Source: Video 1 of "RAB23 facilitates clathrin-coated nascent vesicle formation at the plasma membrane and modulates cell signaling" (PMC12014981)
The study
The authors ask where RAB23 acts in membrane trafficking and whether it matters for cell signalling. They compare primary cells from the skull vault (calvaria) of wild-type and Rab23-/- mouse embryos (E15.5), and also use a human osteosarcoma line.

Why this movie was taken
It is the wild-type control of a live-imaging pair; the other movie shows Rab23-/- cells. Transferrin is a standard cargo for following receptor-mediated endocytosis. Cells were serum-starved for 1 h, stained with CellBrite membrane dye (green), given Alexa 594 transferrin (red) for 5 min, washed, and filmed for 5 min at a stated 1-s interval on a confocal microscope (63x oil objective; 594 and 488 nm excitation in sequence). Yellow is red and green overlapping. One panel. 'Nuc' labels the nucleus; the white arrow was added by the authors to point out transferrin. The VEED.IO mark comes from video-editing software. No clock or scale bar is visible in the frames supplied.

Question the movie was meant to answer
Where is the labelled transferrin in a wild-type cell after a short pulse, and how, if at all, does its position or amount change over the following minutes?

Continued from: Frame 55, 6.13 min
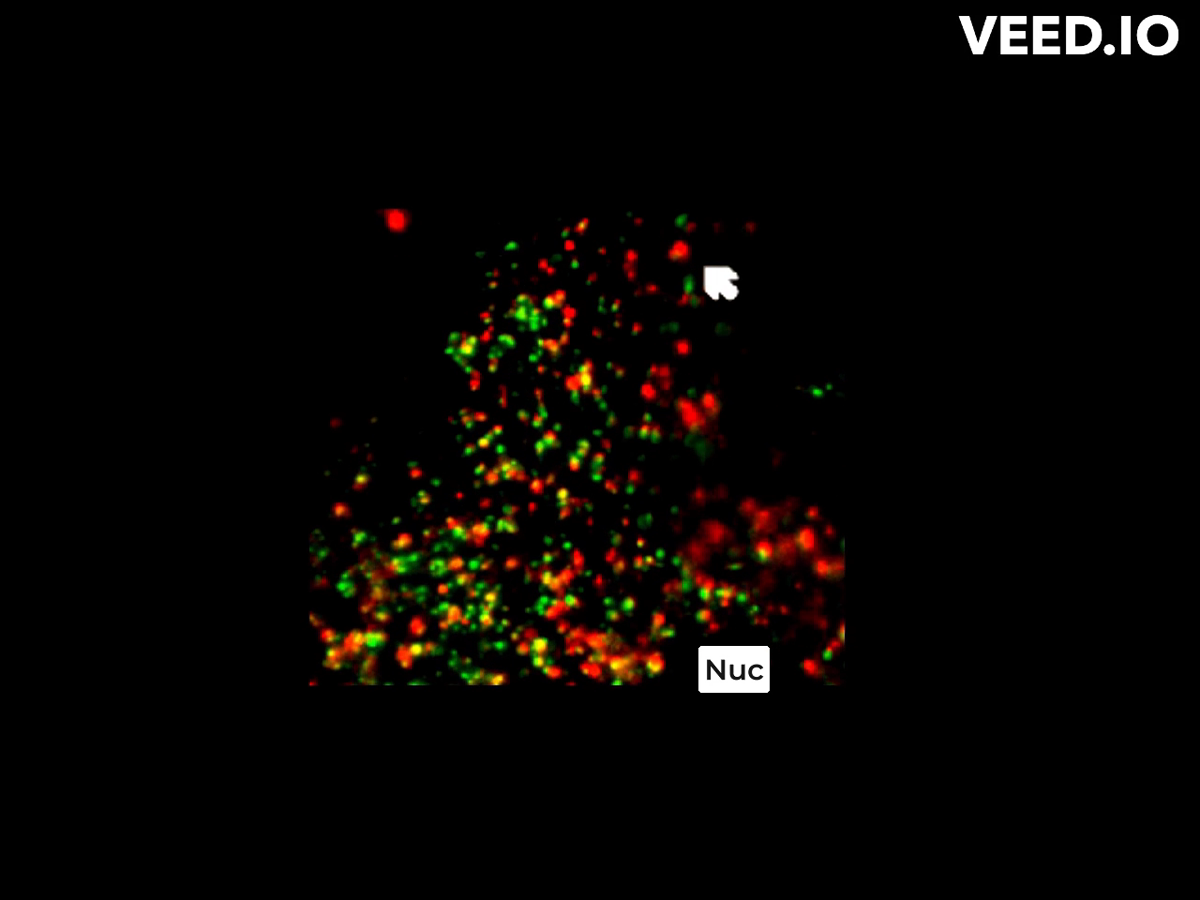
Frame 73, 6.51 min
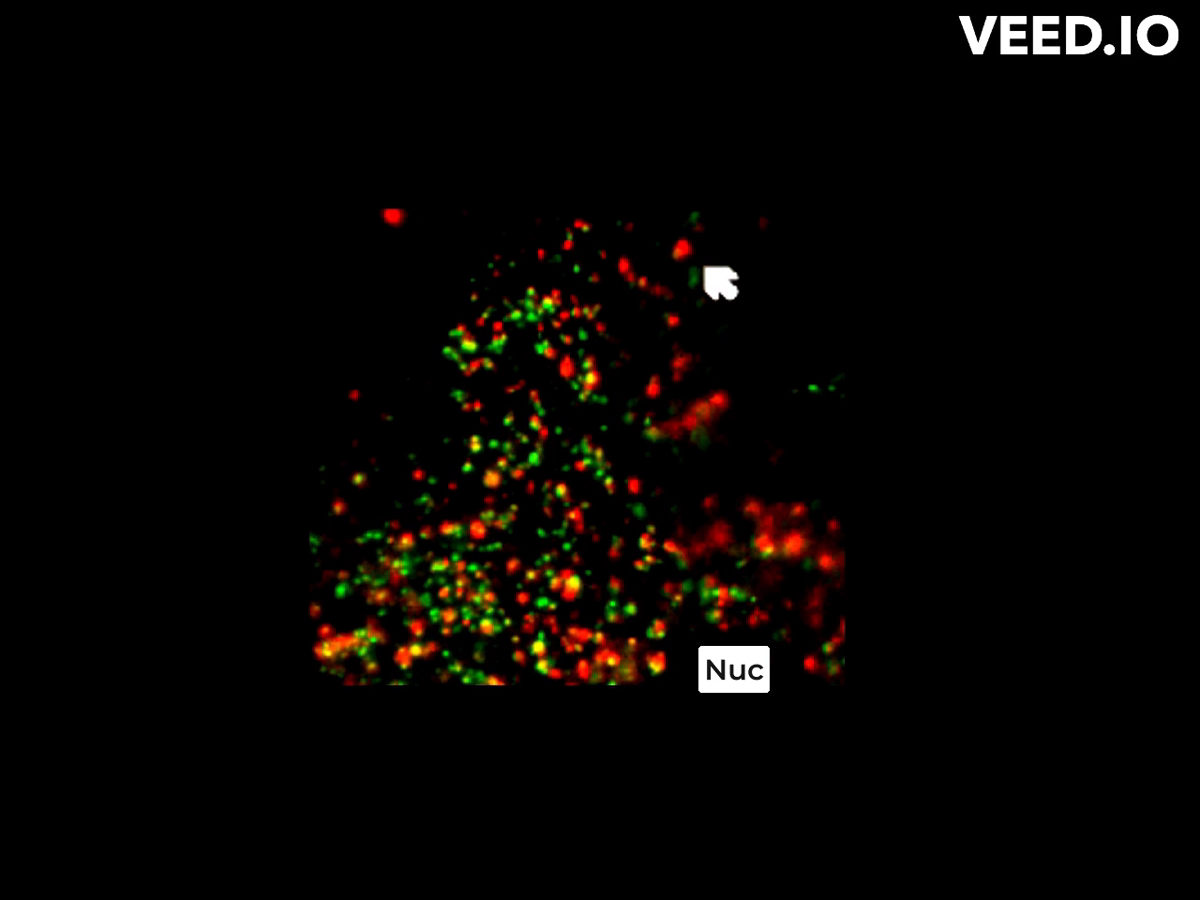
The cell stretches one transferrin-bearing compartment and takes apart another contact. In the former diffuse patch, the two rejoined bodies draw together for about the first 15 seconds. The mass then lengthens, mostly in the last few seconds, into an oblique chain whose inner end reaches dual-labelled puncta. This could be an endosome being pulled into a tubule by a microtubule motor, or several vesicles lining up; since most earlier elongated shapes here fell apart or rounded up, a sorting tubule remains only a possibility.

Further into the cell, the transferrin-rich and dye-bearing parts of the docked pair stay together until the last few seconds, then separate visibly. This strengthens docking over complete fusion.

Below the arrow, a transferrin punctum moves slowly inward, so traffic near the edge is not uniformly outward. By the arrow, the bright transferrin body stays put, and its former partner now sits farther along the margin in contact with another transferrin punctum. Transferrin is still abundant near the nucleus but about a third dimmer there than at the start; the outer cytoplasm has just begun to dim. CellBrite falls faster everywhere, so bleaching or focal drift may contribute and no release can be inferred.

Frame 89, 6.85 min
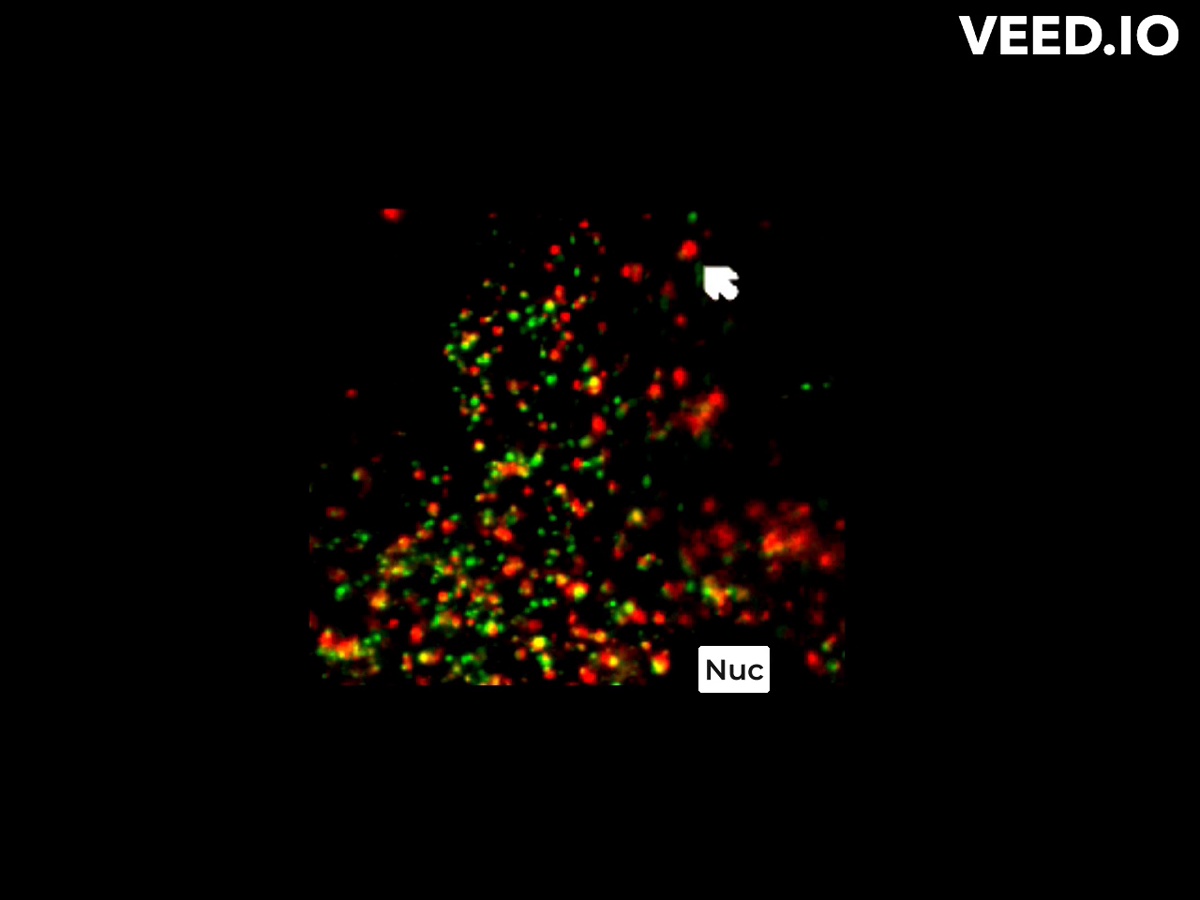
The cell sends a transferrin compartment past its former docking partner and on toward the nucleus. In about the last eight seconds, the transferrin-rich body of the separated pair comes back, presses against the dual-labelled one, slips beneath it and emerges on its nuclear side. Successive positions follow one smooth arc, with the largest step under two body diameters, so this is very probably the same endosome. It leaves the dye-bearing body behind, so the contact did not end in fusion; dynein probably drives the run.

In the former diffuse patch, the oblique chain shortens within the first few seconds into a compact wedge that keeps this form, which weakens the case for a sorting tubule. Below the arrow, the punctum that had been moving inward settles beside its neighbour early on, rounds up and stays there.

Deeper in the cell, a dual-labelled punctum gradually gathers dye-bearing neighbours into a cluster with a transferrin-rich core. Between that cluster and the nucleus, a dye-rich punctum gains transferrin signal about midway and keeps it, perhaps by docking or fusing with a carrier, though overlap remains possible. Transferrin persists by the arrow and near the nucleus, so recycling remains unshown.

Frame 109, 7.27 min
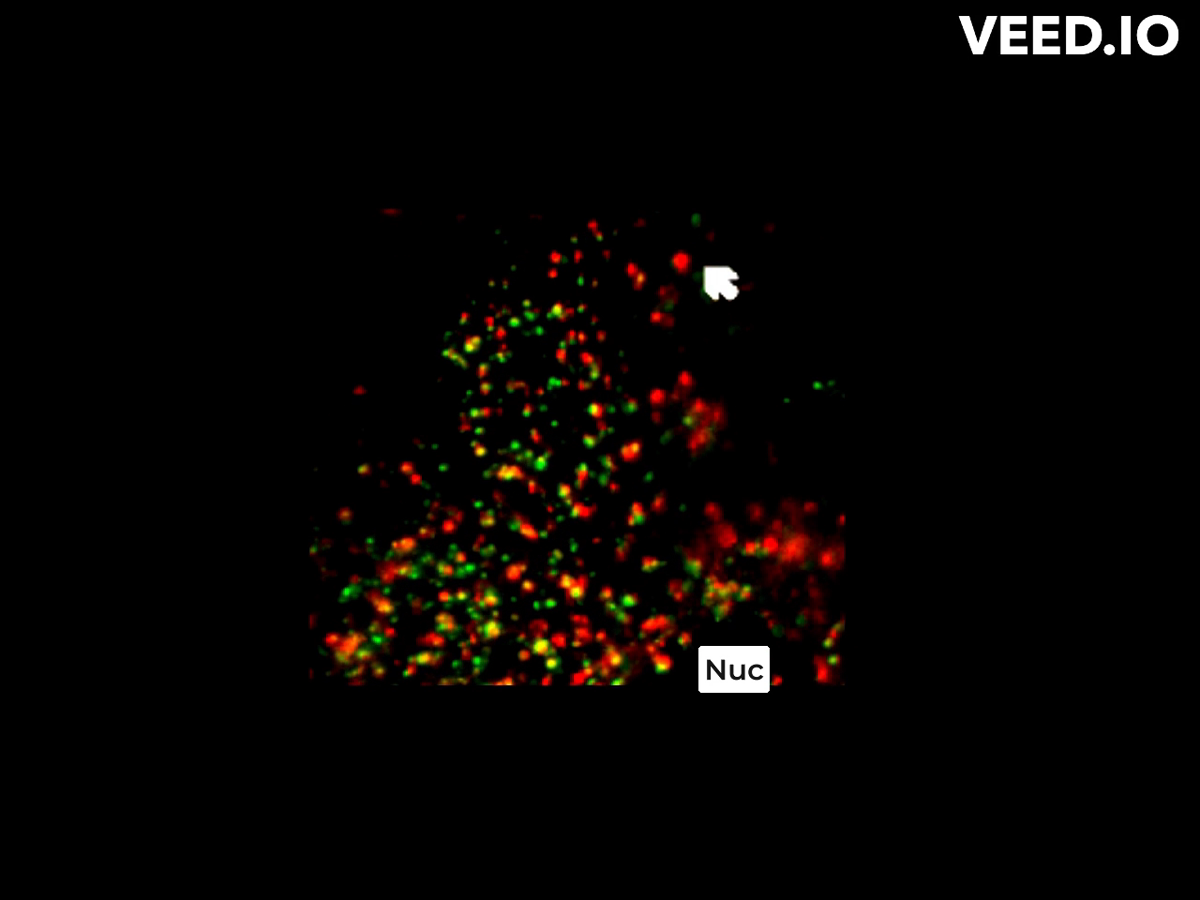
The cell completes the inward run of its transferrin compartment, then parks it. The body that slipped past the dual-labelled one continues obliquely toward the nucleus for about seven or eight seconds, covering roughly three of its own diameters, and then stops. With the start of the run before this interval, it has crossed about seven diameters in 15 seconds, the longest journey so far. A fast, directed run followed by a pause fits motor transport, perhaps by dynein, ending in tethering. In the last few seconds it lengthens and gains some dye overlap, perhaps by meeting a dye-bearing vesicle. The dual-labelled body it left also edges inward, more slowly and mostly later.

The compact wedge of the former diffuse patch briefly overlaps dye, then opens into several lobes, again suggesting clustered vesicles rather than one fused endosome. Deeper in, the gathered mixed cluster sheds most of its dye-bearing neighbours, so that contact was also temporary.

The bright transferrin body by the arrow shifts slightly inward, mainly in the second half. Transferrin around the nucleus now holds steady after its earlier dimming, while the outer cytoplasm loses about a tenth of its signal; transport, release, bleaching and focus could all contribute.

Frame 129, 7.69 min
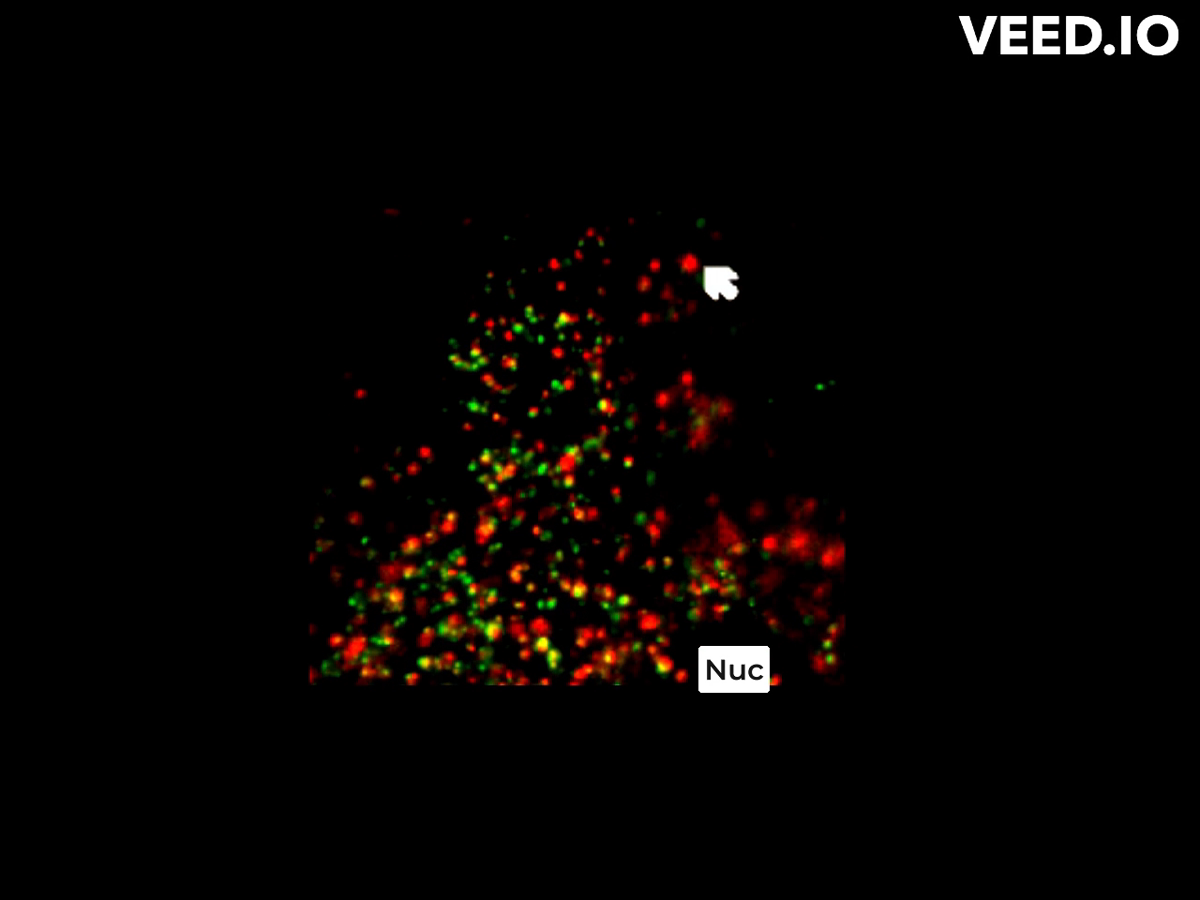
The cell moves the parked transferrin compartment on again, this time across the cytoplasm rather than toward the nucleus. The body holds its place for about seven seconds, then leaves a small dual-labelled punctum behind, so its recent dye overlap was a contact and not a lasting fusion. It moves sideways about one diameter per image in two quick steps, reaches dye-bearing vesicles, and then creeps on more slowly against them. Intermediate positions link the old site to the new one, so this is most likely one endosome. Pause, fast run and slow drift would fit a tethered endosome engaging a motor intermittently. The dual-labelled body it had left earlier stops edging inward and shifts slightly back out.

Near the nucleus, two rounded transferrin bodies merge early into a wedge that lasts but dims, by crowding, contact or focal drift. The mixed cluster beside it loosens into small puncta. By the arrow, the bright body persists, while a neighbouring close pair of transferrin puncta separates. The outer cytoplasm now holds about 30% less transferrin signal than at the start, but dye has fallen further, so net recycling is still unproven.

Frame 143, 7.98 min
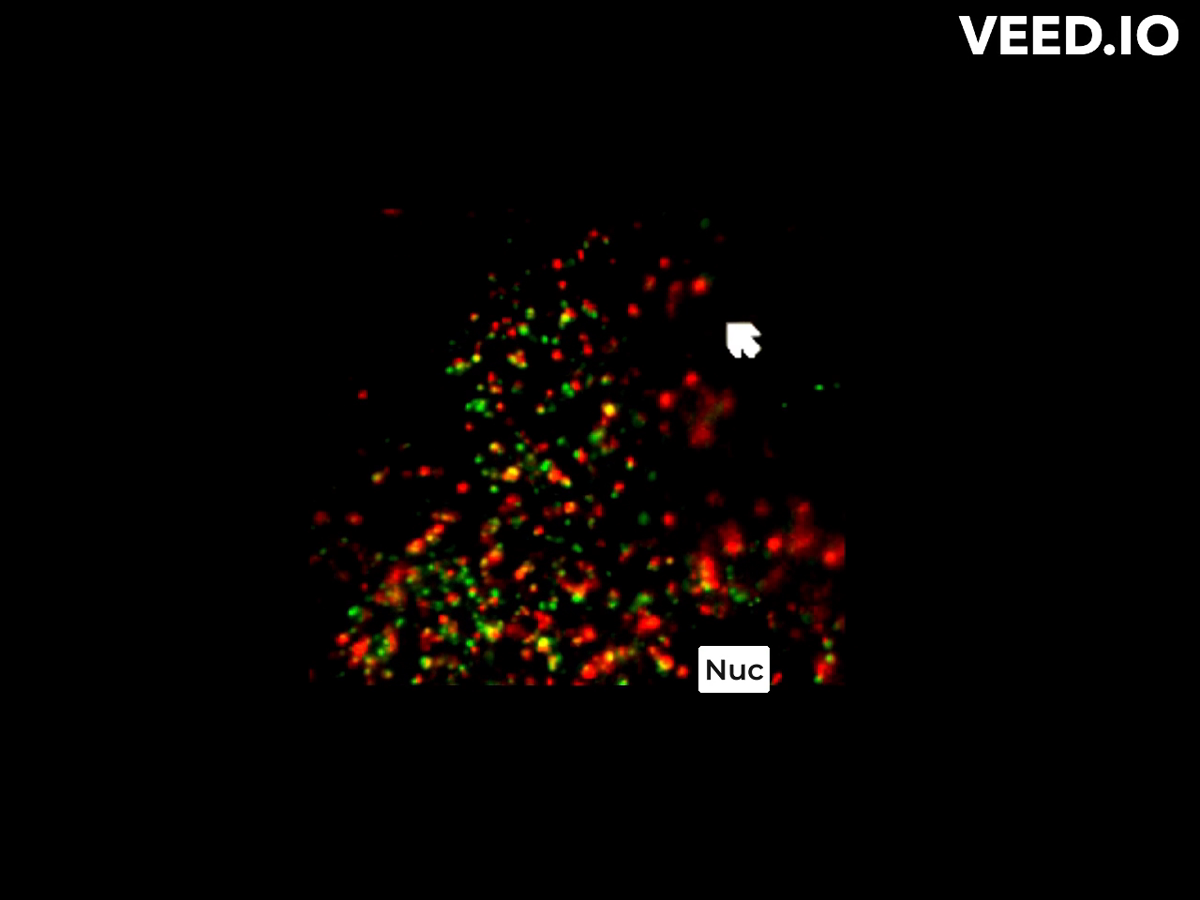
The cell breaks up two of its larger transferrin accumulations, so these also look more like temporary contacts than stable compartments. The bright mid-cell body that had travelled and parked stays compact for about eight seconds. It then appears double, shrinks, and is left among smaller puncta, some dye-bearing. Fission of a sorting endosome could do this, but so could touching vesicles parting or leaving focus. Near the nucleus, the dim wedge resolves late into a rounded body and a separate, elongated transferrin-rich one, which favours contact or crowding over fusion.

The bright transferrin body at the edge, which the authors' moved arrow no longer adjoins, drifts along the margin toward the nuclear side, mostly within ten seconds, then slows. It moves farther than its neighbours and keeps its signal, so its cargo is being carried rather than released. A dual-labelled punctum meanwhile becomes rounder and its labels overlap more, perhaps through docking.

The former diffuse patch barely changes. Transferrin signal in the outer cytoplasm is now about a third below its starting level while that around the nucleus is steady; this could be inward transport or recycling, but dye is fading there too.

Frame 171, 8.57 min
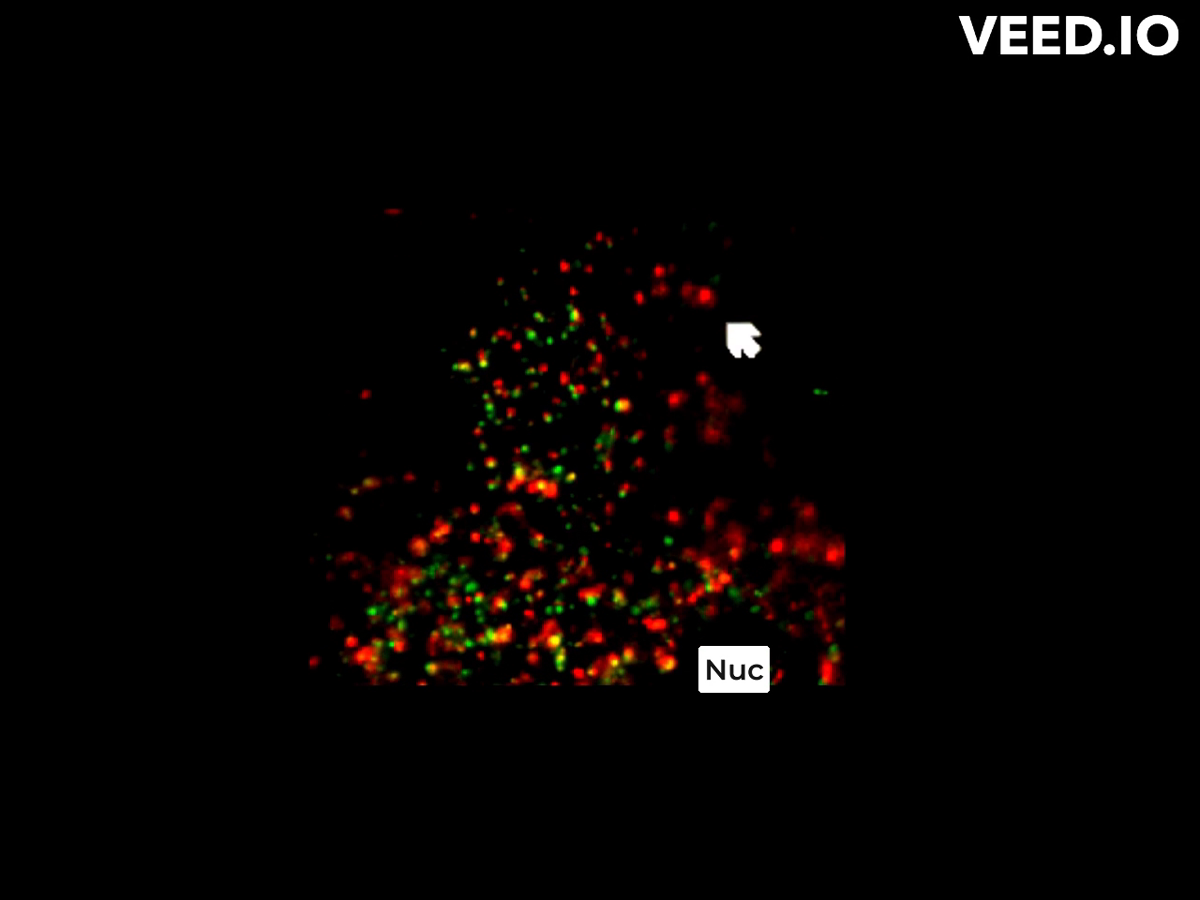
The cell gathers one transferrin cluster while another loses signal. In mid-cell, a transferrin-rich body gradually closes on a dual-labelled one, mostly in the second half of the interval, and by the end they form one elongated cluster. This could be docking before fusion, but earlier contacts here came apart.

The former diffuse patch keeps its lobed outline and brightens slightly for about 15 seconds, then loses roughly two-fifths of its transferrin signal by the end. The whole field dims only slightly meanwhile, so bleaching alone cannot explain it; the patch has always looked blurred, so leaving the focal plane is at least as likely as release. It and several neighbours also shift slightly toward the margin together, suggesting movement of the cytoplasm or whole cell rather than separate motor runs.

The nearby dual-labelled punctum becomes transferrin-dominated early, then shows transferrin and dye side by side. Its greater overlap in my last note therefore probably reflected close contact, not full mixing. At the edge, the bright body creeps a little farther toward the nucleus, keeps its cargo, and now lies against a dimmer companion. Transferrin remains plentiful around the nucleus while the outer cytoplasm keeps thinning.

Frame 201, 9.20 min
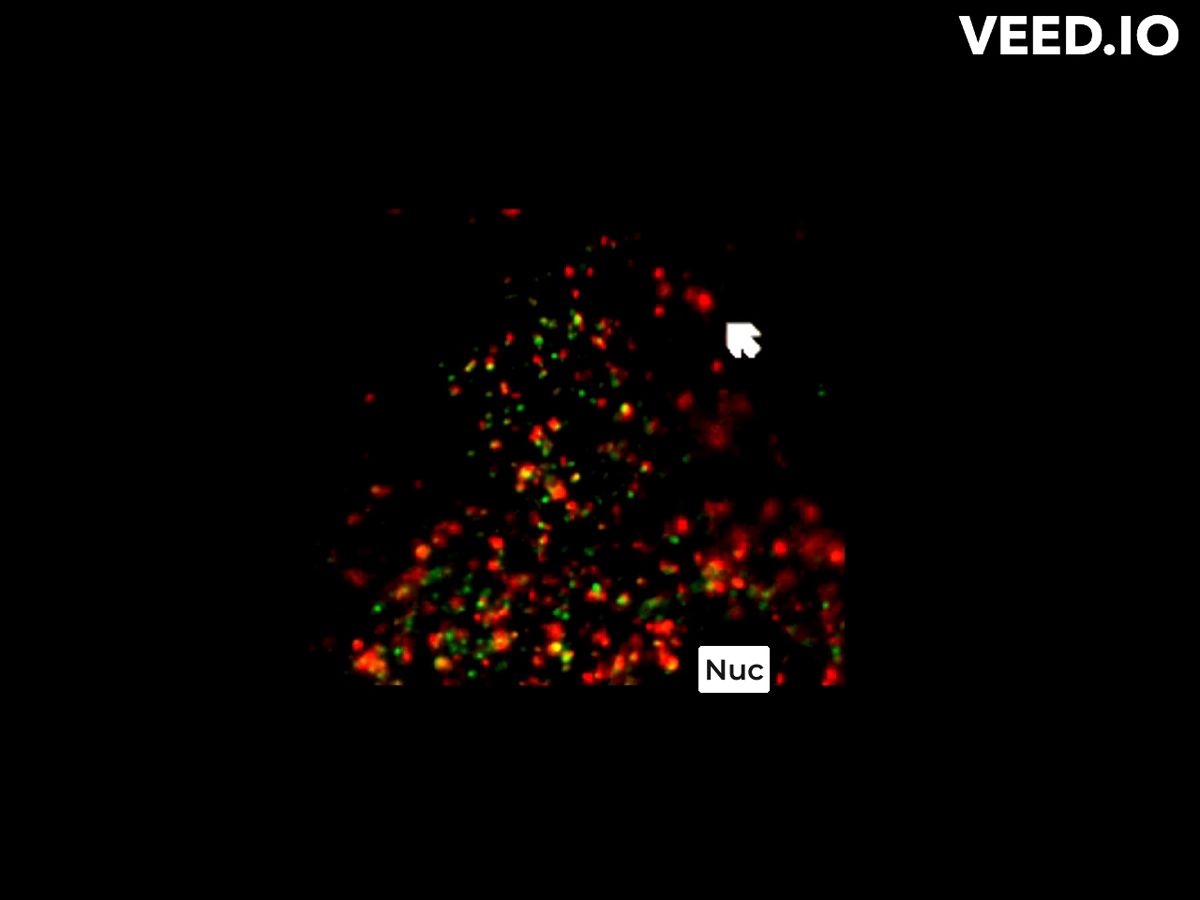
The cell takes its newly gathered mid-cell cluster apart again. The elongated cluster holds for the first several seconds, then opens into a dual-labelled body and a transferrin-rich one, which stay close but distinct. Docking without lasting fusion therefore fits better than the start of a fusion I considered last time. As they part, transferrin-bearing puncta gather just outward of them beside dye-bearing vesicles, then resolve into separate spots by the end; their origin cannot be told.

The small transferrin punctum on the outer side of the former diffuse patch steps outward about midway, between one image and the next. It is dim at first, then brightens about ten seconds later and stays. A short motor-driven hop, with a brief dip out of focus, is the simplest reading. The patch itself remains faint but is not lost.

The nearby dual-labelled punctum keeps both labels throughout, so its contact, or shared compartment, outlasts most here. The bright edge body and its dimmer companion barely move and keep their cargo. Transferrin around the nucleus holds its level, yet the outer cytoplasm is down to about half its starting signal; inward transport or recycling could contribute, but dye there has fallen even more.

